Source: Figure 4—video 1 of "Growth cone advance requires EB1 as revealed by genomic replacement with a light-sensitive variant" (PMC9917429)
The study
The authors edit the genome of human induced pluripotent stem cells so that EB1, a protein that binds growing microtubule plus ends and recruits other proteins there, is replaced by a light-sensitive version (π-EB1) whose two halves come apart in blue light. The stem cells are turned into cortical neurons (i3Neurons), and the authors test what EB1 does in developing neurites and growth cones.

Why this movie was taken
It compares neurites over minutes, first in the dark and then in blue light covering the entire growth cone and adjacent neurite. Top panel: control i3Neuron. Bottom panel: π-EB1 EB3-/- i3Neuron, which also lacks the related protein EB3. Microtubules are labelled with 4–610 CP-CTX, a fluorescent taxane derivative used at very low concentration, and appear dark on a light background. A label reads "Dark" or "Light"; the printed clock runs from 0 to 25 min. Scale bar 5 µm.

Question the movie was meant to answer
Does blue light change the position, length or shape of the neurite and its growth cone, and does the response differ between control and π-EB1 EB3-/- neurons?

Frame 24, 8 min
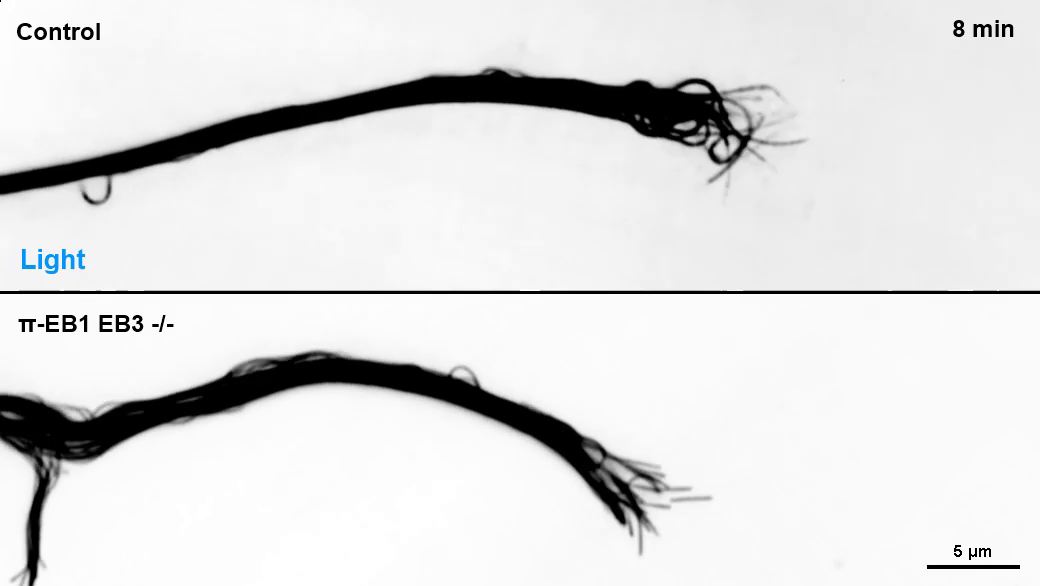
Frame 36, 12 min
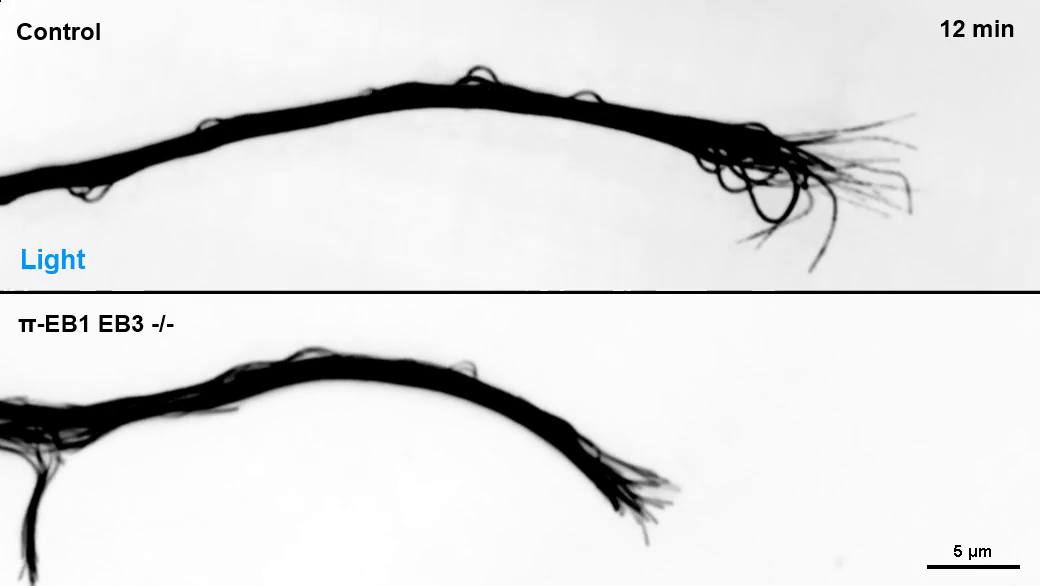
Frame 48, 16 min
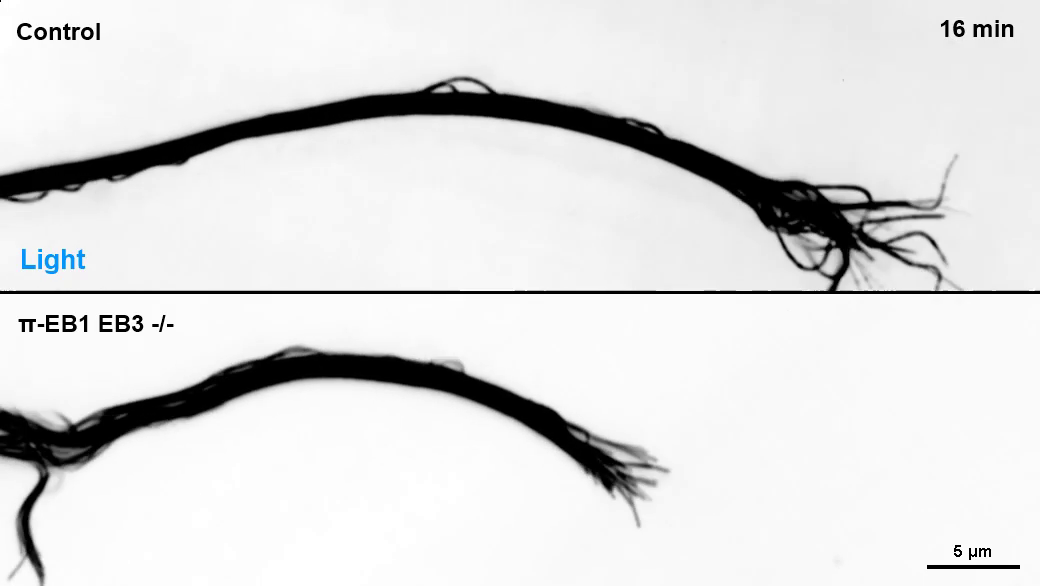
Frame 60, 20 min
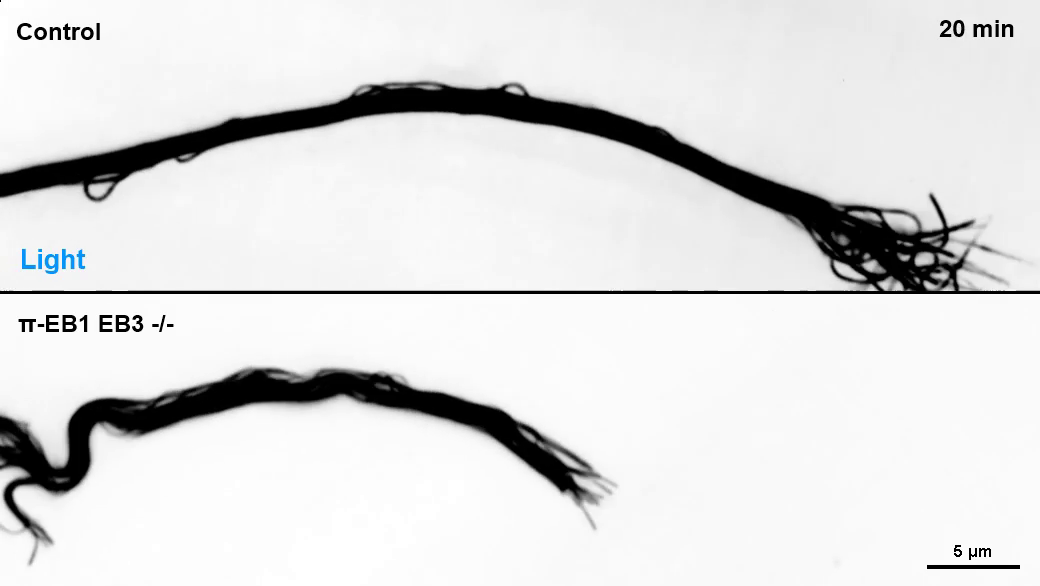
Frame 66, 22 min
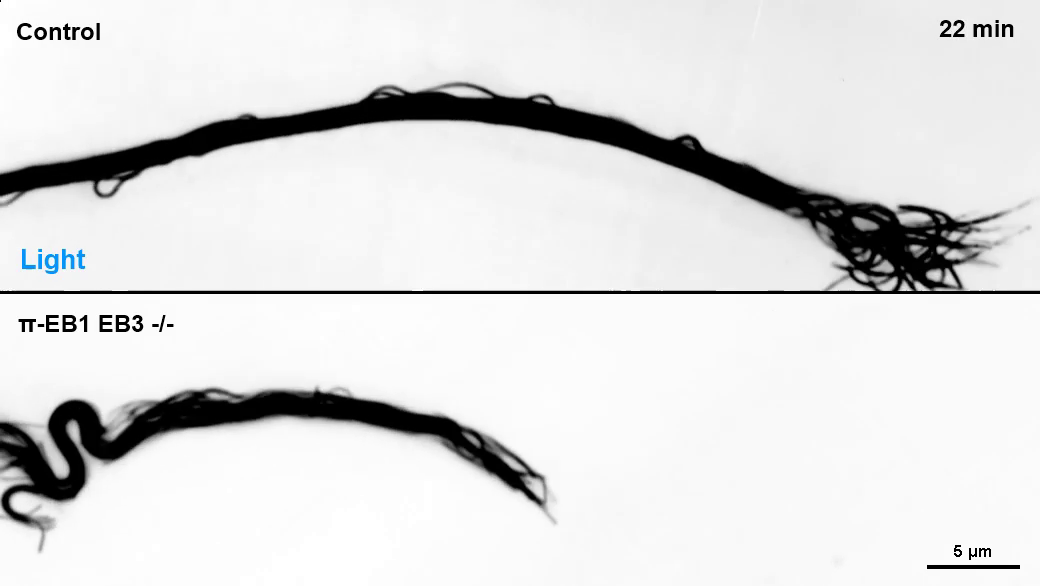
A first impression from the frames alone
The final folding site is foreshadowed by reversible sags at the same place up to about 14 min earlier. Seen: the shaft next to the branch sags at 6 min, straightens by about 11-15 min, kinks again at 16-17 min, and then folds into the S-bend and serpentine from 19-20 min. The rest of the shaft never folds this way. Inference: this segment is a pre-existing mechanical hinge, where bundling is weak or the branch fixes the shaft, and the early reversible buckle shows the neurite already close to instability. The repeated site suggests that geometry, not a random defect, decides where a retracting neurite stores its slack. Whether the first sag is caused by light is untested because the dark period is short.

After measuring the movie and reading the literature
Retracting neurite folds where it briefly sagged earlier
In one retracting human neuron process, the stretch beside a side branch dipped early in blue light, largely flattened again within about six minutes, and a few minutes later became the first bend of a large fold; why it chose that spot is untested.

What would settle the cause is missing: other branched and unbranched neurites, long dark recordings, and any measure of bundling, adhesion or force. What follows is one neurite, one early sag and one later fold (1 of 1).

A neurite that loses its growth cone's grip must put its length somewhere. This pi-EB1 EB3-/- neurite, retracting in blue light, throws its shaft into a serpentine beside a side branch. The first reader noticed that the same place had sagged earlier and recovered.

The pixels bear this out. The upper edge of the shaft sagged by 0.35-0.54 um up to 5 min, 1.4-1.5 um at 6-7 min, 0.43-0.62 um at 11-15 min, and then 1.24 um at 16 min rising to 3.15 um at 20 min. Drift is too small to explain it. A splayed microtubule strand just beyond the branch, visible in the dark, lies at the bottom of both sags.

The rest of the shaft is not rigid. In the dark a deflection of 0.70-0.78 um appeared further along at 3 min, and shallow mid-shaft bends came at 19-20 min. The control shaft stayed at or below 0.27 um for 3-19 min, with one larger value (0.51-0.97 um) beside its growth cone at 2 min.

Why there? A loop on the shaft served as a distance marker. In the second episode it moved back 1.3-4.2 um, close to the extra length estimated in the sag, as expected if retraction slack is stored there. The first episode fits less well. At onset the marker was no further back than it had been in the dark, and at 11-15 min the shaft was nearly straight although the marker had not returned. Part of the straightening was the proximal shaft sinking. The branch was straight with its tip moving down in the first sag, but curled and shortened in the fold. A sideways pull at the junction may therefore explain the first sag, and the two need not be one instability.

None of five other movies shows a branched, labelled shaft folding; two retract without an S-fold in the frames viewed. Light as trigger cannot be judged.

The paper's Figure 4A pictures the final fold but not the first sag, and the text analyses length only. Microtubule bending during contractile retraction is known (PMC4179426). What remains is a sound single observation: the fold began where a reversible sag had been. The hinge is a guess worth testing.

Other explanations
1. The first sag is a sideways pull by the branch or a shift of the proximal shaft, and only the later fold is compression (about 35%). For: branch straight with its tip moving down at 6-8 min, curling and shortening at 16-20 min; the left end of the shaft sinks; the distal marker moved too little at onset. Against: the marker does move further back at 7-9 min and the apex lies slightly distal to the branch base. No force was measured.
2. Coincidence or field-edge selection (about 20%). For: n=1; dark deflection of 0.70-0.78 um elsewhere at 3 min; mid-shaft bends at 19-20 min. Against: at 6-8 min the sag is the largest downward deflection in the field and lies at the same strand as the fold.
3. Artefact of drift, focus, duplicate frames or display (under 5%). Against: over 20 px, local, both thresholds, background spot nearly still.
4. Light as trigger of the first sag: it appears between the first light image and the next, but the dark baseline is about five images of one neuron. Cannot be told.

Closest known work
Nearest: PMC4179426 (opened, passages read). Cannabinoid-triggered actomyosin contraction retracts axons while microtubules bend into periodic local loops within 4 min. Same: shaft microtubules bend during contractile retraction. Differs: trigger, periodic bends, and no reversible sag preceding a fold at the same site in the passages read.
PMC3705140 (opened, passages read): microtubules buckle and loop in collapsing NG108-15 growth cones; not a shaft site that predicts a fold.
Not opened, abstract openings only: PMC9490347 (elastic instabilities of filament bundles); PMC5641356 and PMC3164175 (RhoA/ROCK-linked neurite retraction).
Left as new: one example of an early, reversible sag at the later fold site beside a branch. The search covers openly licensed papers and matched titles and abstracts only.

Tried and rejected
Shortest-path centreline: the label mask cut the shaft; corrected it still short-cut closed loops at 23-25 min, so the upper-edge chord was used and trusted only to 20 min. A first run stopped on a split mask. Loop position at threshold 60 was contaminated by shaft pixels, so the threshold 120 series was used; that series still varies by 7 px (0.38 um) in the dark, which limits its use for the first sag. Branch lowest-point values fail at 13 min and when the tip leaves the pane. Drift and duplicate frames were tested and rejected as the cause of the sag.

